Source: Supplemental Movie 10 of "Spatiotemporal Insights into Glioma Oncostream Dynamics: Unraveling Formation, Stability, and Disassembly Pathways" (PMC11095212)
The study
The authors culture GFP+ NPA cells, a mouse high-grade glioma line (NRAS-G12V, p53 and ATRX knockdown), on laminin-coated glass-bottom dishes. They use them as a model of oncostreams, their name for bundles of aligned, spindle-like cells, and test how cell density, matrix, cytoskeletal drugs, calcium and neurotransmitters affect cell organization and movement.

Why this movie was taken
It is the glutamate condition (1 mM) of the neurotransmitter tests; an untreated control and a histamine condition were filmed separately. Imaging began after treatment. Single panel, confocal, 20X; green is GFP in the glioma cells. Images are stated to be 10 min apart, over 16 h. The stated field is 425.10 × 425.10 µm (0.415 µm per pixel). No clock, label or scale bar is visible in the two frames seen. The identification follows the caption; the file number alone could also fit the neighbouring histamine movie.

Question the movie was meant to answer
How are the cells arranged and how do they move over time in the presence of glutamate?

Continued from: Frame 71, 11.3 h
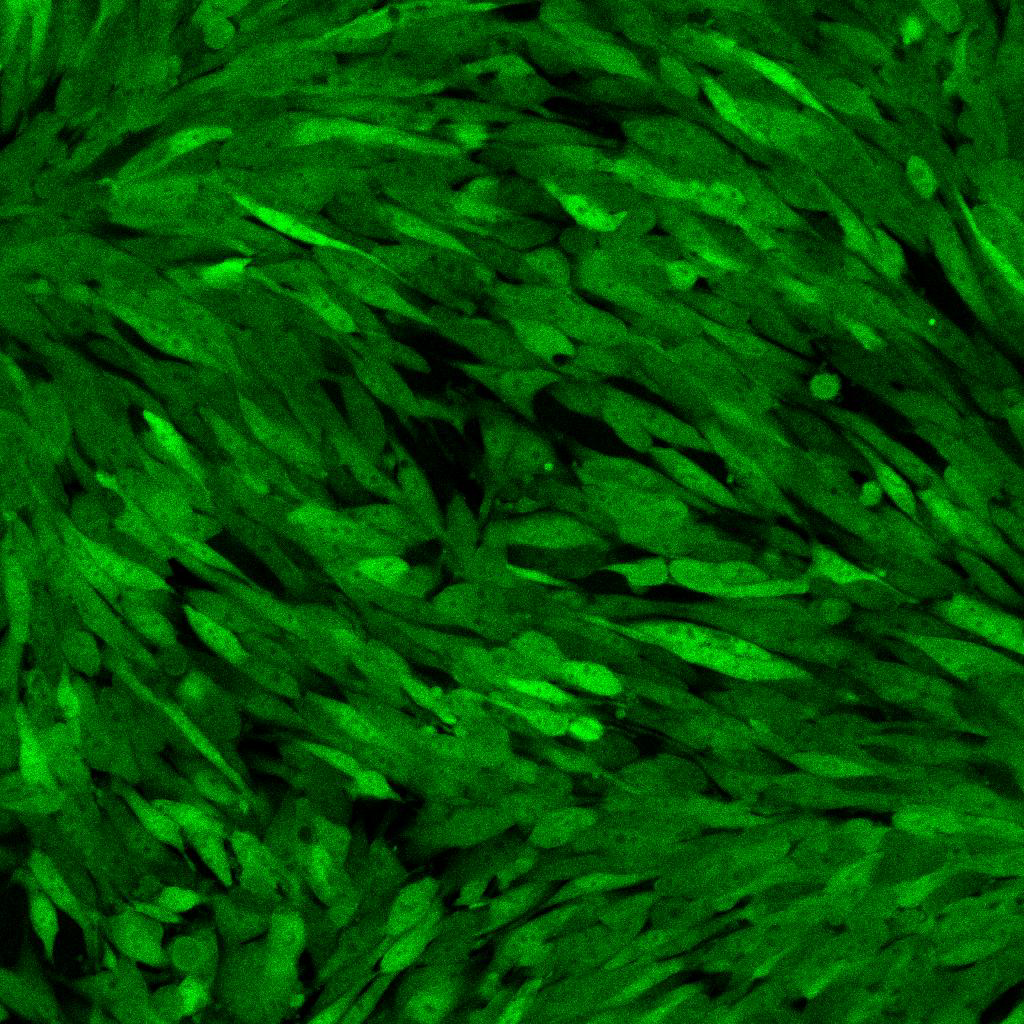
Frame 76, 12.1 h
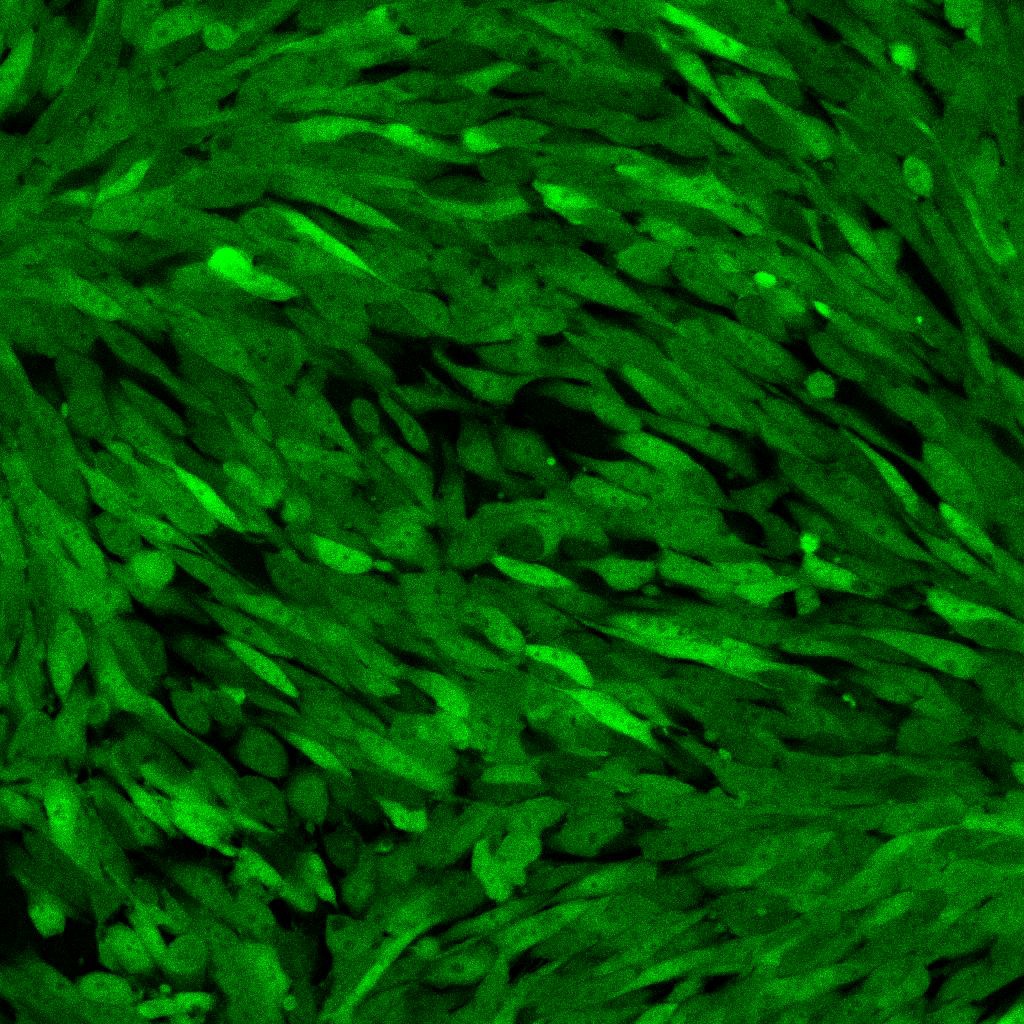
Crowded glioma cells below the centre collide, then realign along the oblique axis. Between 11.5 and 11.8 h, a bright oval, a sphere and an adjoining spindle press into one irregular cluster; by 12.1 h two tapered cells emerge almost end to end. Their identities blur in contact, but the outcome repeats the earlier cluster's recovery.

At the left, opposing traffic loosens the packing. A thin cell of nearly even width shifts its bulk to its upper-left end, thinning the opposite tail, probably as contraction works against a still-anchored rear. A nearby bright spindle glides the other way by about 35 µm, mostly before 11.8 h, narrowing. Dark spaces open between them, where dim oval cells stand out after 12.0 h, probably having lost neighbour contacts or adhesion.

Just above, a tapered cell shortens within 10 minutes, then rounds by 12.0 h into a smooth sphere whose nucleoli are no longer visible. It may be entering mitosis, though no daughters have appeared. In the lower right bundle, a spindle becomes many-armed with a round knob, possibly a bleb or an overlapping cell.

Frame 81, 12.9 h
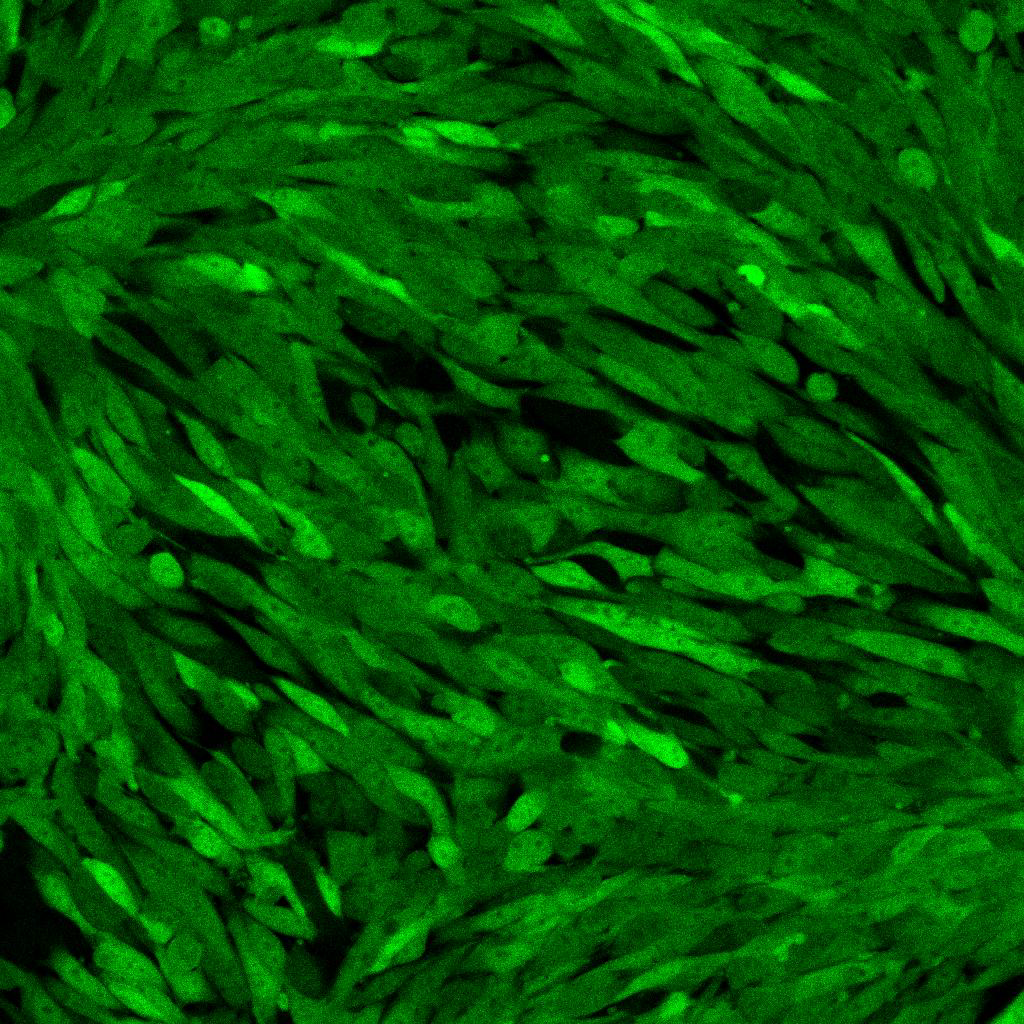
The loosened lower left region repairs itself: rounded glioma cells there re-elongate along the oblique axis and close much of the space around them. Beside the bright spindle, small bright bodies fill out into a tapered cell by 12.9 h, probably by spreading or entering focus, while dim ovals narrow or become covered. Renewed adhesion, with neighbours as guides, would explain this and shows that the oval state was not terminal for all of them.

The bright spindle that had been gliding now pauses: its body shifts only about 5 µm, though it stays drawn out along the axis. The front bright cell below the centre instead advances about 20–25 µm toward the lower right, opening a pocket behind.

The sphere at the left becomes smaller and shows a dark central figure at 12.3 h, nearly vanishes, then re-enlarges. After its earlier loss of nucleoli, this fits a division with one daughter leaving the focal plane, but a rounded cell moving through focus remains possible. A lobed cell below the centre resolves into two compact bodies by 12.9 h, through separation or division. The many-armed cell loses its knob and realigns.

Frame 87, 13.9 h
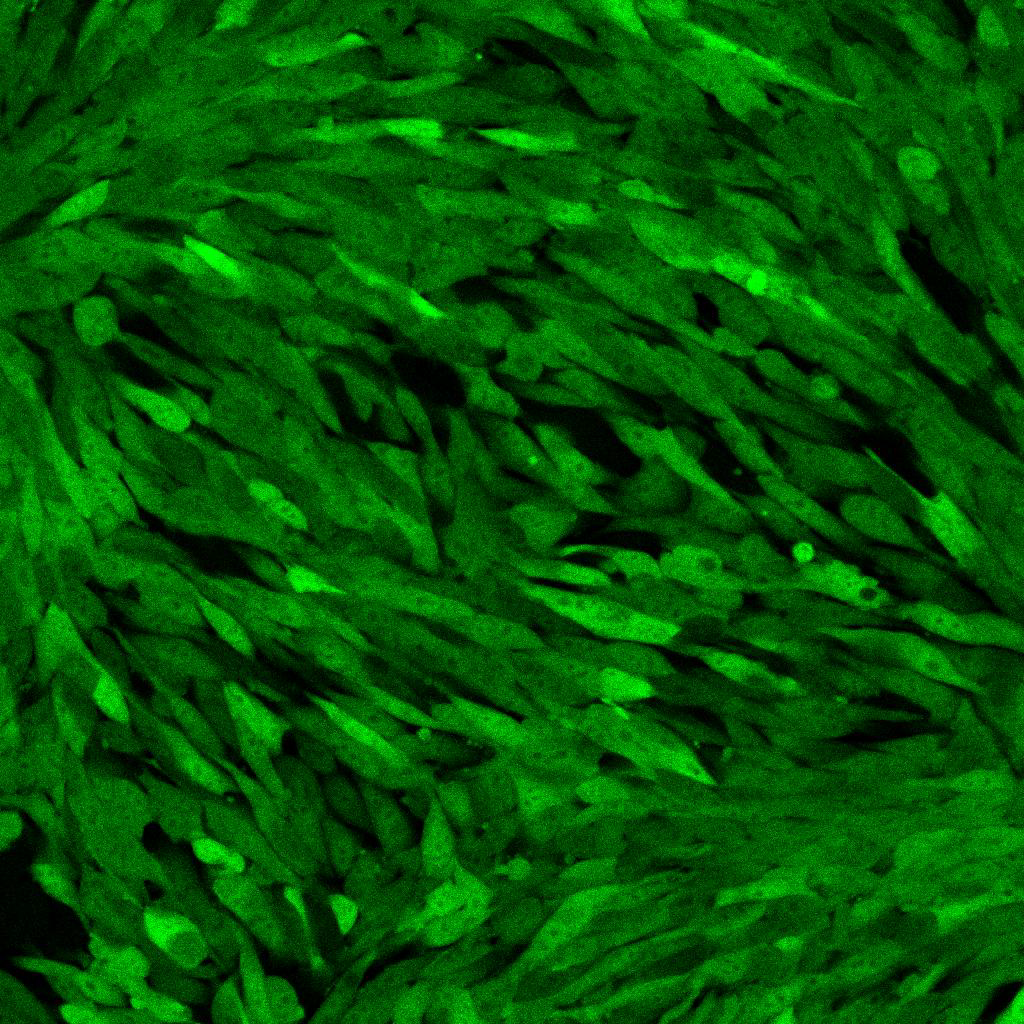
Neighbouring glioma cells slide past one another in opposite directions, and the fastest alternates between stretching and tail release. Left of centre, the bright spindle ends its pause, keeping a long, pointed front until about 13.4 h before it pulls in its tail by 13.9 h. Its body travels roughly 50 µm toward the lower right while its length falls by about half, as expected if rear adhesions release faster than the front extends. An oval neighbour retreats about 15–20 µm the other way.

The body left from the sphere with the dark centre elongates by about 13.3 h, then probably becomes a spindle shifted along the oblique axis. Only one cell can be followed, so a single daughter re-spreading and simple recovery from rounding both remain possible. Conversely, a broad cell at the upper left rounds by 13.6 h and stays round, losing its visible nucleoli by about 14 h, so mitosis is possible there.

Below the centre, the front cell lengthens into a tapered spindle as the pocket behind it closes. Space reopens at the right as cells draw apart, and a small bright sphere appears nearby, possibly a dying cell or fragment.

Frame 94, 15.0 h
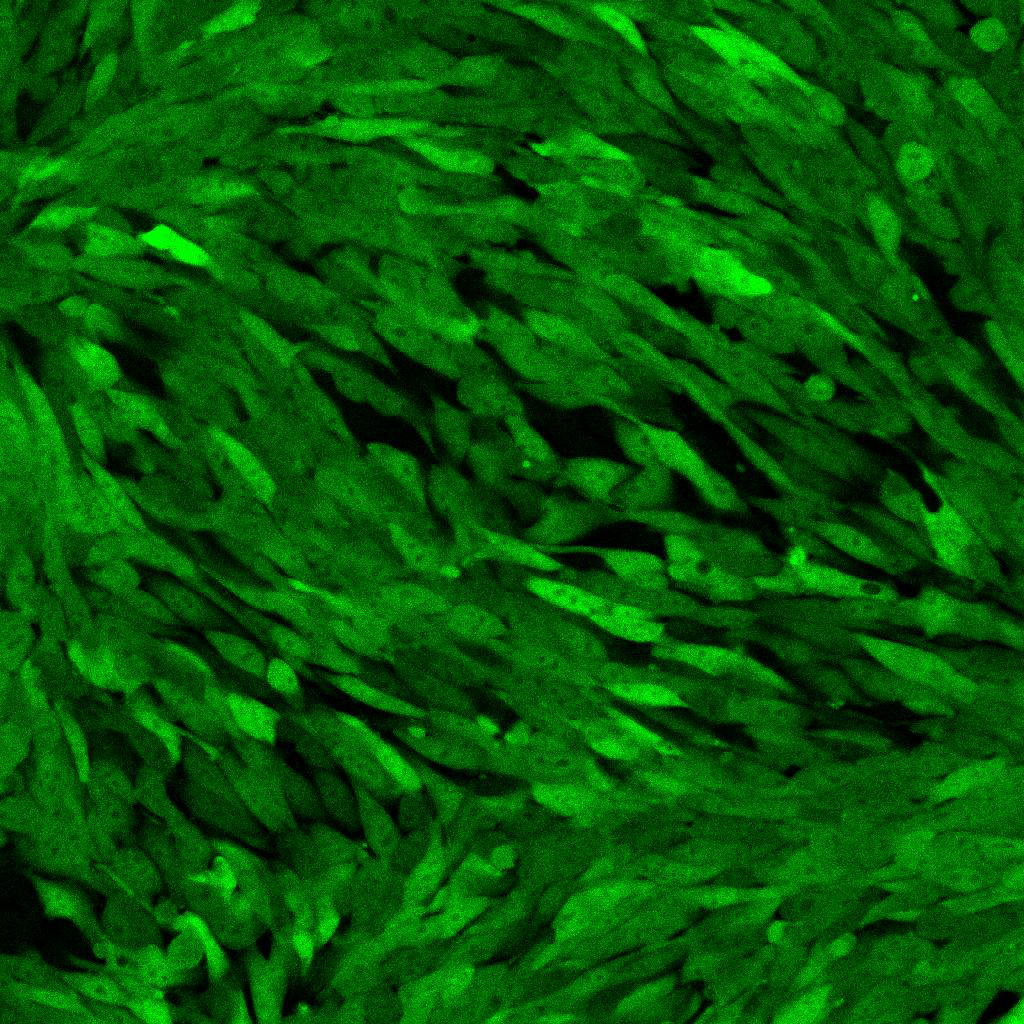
A glioma cell at the upper left divides, the clearest division in this movie. The cell that rounded by 13.6 h splits at about 14.2 h into two round bodies, each with a dark curved figure inside, as expected where condensed chromosomes exclude GFP in telophase. A third lobe below them fades over the next 20–30 minutes; it could be part of the dividing cell or the end of an adjoining spindle. The two daughters stay side by side to 15.0 h as they shrink and begin to flatten. Roughly 40–50 minutes of rounding before the split fits mitosis, although no chromosome label confirms it.

Around them, opposing traffic continues. An oval cell just below slides about 30 µm toward the upper left, mostly by 14.5 h, and another left of centre moves about 20 µm the same way. Lower down, a tapered spindle shortens into a compact oval while travelling roughly 30 µm toward the lower right, probably as its rear releases.

The fast bright spindle instead stalls and stretches, thinning to a dim sliver by 15.0 h, either flattened, covered by neighbours or out of focus. A cell extends into the lower left gap while central gaps shift, so space is again redistributed.

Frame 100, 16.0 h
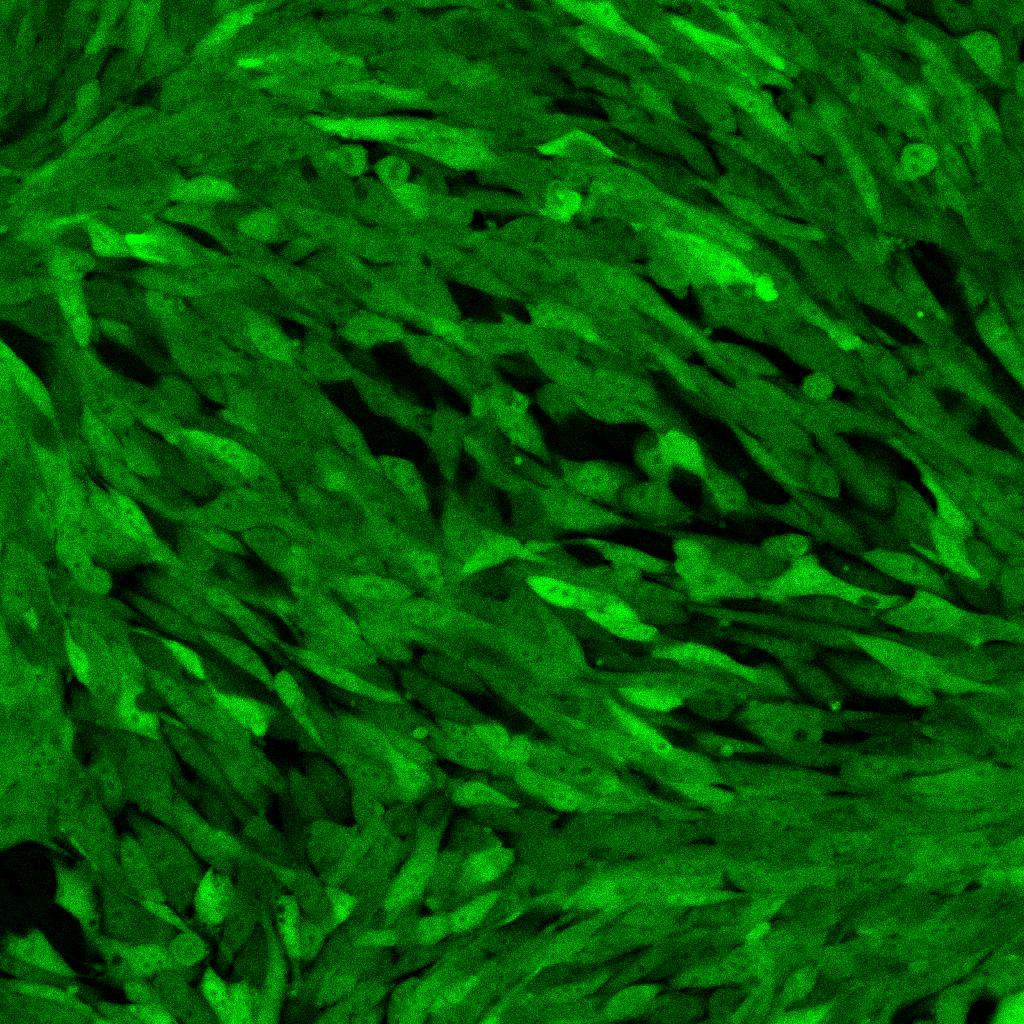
The glioma cells finish still trading shape and position within an arching and oblique order that has outlasted 16 hours of local turnover. In the lower left, a compact oval stretches to roughly twice its length over about 30 minutes, becoming a spindle of about 35 µm, and the blunt bright cell beside it tapers on the same axis, as expected if neighbours guide spreading.

At the upper left, the two daughters re-spread into short ovals by about 15.4 h, so both appear to re-adhere after division. Another oval then creeps about 20 µm toward the arch and partly covers them. Right of centre, a spindle draws its bulk to its upper-left end, leaving a thin, bent tail, probably through contraction against a remaining anchor.

Several small spheres appear along the arch after about 15.5 h. One oval body at 15.8 h is replaced by two close rounded bodies at 16.0 h, possibly another division; contraction or early death could explain the others. The collective pattern thus persists through exchange, division and opposing movement, even as motion across the sheet slows. This movie alone cannot show whether glutamate alters any of these.

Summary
These glioma cells form a crowded sheet in which neighbours probably guide each other's long axes, while each cell keeps its own front and rear. At 0.0 h, an upper arch, an oblique middle and an oppositely tilted lower-right domain are already present, and these broad domains last to 16.0 h. The middle of the sheet begins with blunt cells in mixed directions and is more uniformly oblique by 7.8 h, so local order grows there, then levels off.

Within this pattern, cells slide both ways, stretch, retract and overlap. One covers about 45–50 µm in 40 minutes near 2.6 h, then slows by 5.0 h. A file left of centre assembles, compresses near 6.8 h, and resolves into tapered spindles by 7.8 h. Many rounded cells re-elongate with nucleoli visible throughout, favouring temporary contraction. Others probably divide, near 4.9, 7.9, 10.0, 10.8 (two cells) and, most clearly, 14.2 h, where each daughter holds a dark figure expected of chromosomes that exclude GFP. At least one cell below the centre collapses near 4.0 h and does not recover, so some probably die.

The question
In 1 mM glutamate, the cells are arranged as locally aligned domains and move mostly along the local axis in both directions, in bursts, without visible sheet-wide flow. Patches of the sheet shift at a median of about 11–13 µm/h for most of the first 12 h, two to three times farther along the local axis than across it, with similar shares going each way; this falls to about 7 µm/h in the last hour. The 0.0, 7.8, 11.3 and 16.0 h frames show the lasting domains; the intervals near 1.9–3.2, 5.0 and 8.7–9.7 h show opposing movement. Overlap, shape change and uniform GFP labelling make some identities uncertain. By the same measure, the calcium-test control and the histamine field move more slowly after their first two hours, about 7–9 and 5–8 µm/h, and local order rises in both. Those are single fields that began less aligned, and every field was filmed after treatment, so the difference cannot be credited to glutamate.

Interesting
1. Neighbours often move in opposite directions while sharing an axis, as in nematic order with independent polarity. I am confident of the movement, less of the mechanism. Mosaic nuclear labels and tracking could measure directional correlation; a Golgi or centrosome marker could test polarity.

2. Toward the lower left, where three orientations meet, the axis field has a −1/2 topological defect in every frame sampled from 0.0 to 16.0 h. Order there stays low, and a cell-free gap at its edge grows from about 600 to 1,150 µm², with fluctuations. Related glioma cultures show about 30% more apoptosis and about 11% lower cell density at −1/2 defects [PMC12247727], so the defect may weaken packing here. A caspase reporter, traction microscopy and patterned laminin could test it.

3. Most cells keep moving, yet a small sphere right of centre, about 11 µm across, stays within roughly 5 µm of one place from about 2.7 h to 16.0 h. It is probably one dead, arrested or loosely attached cell that its neighbours slide around. Z-stacks with histone, caspase and membrane-integrity reporters would distinguish these.

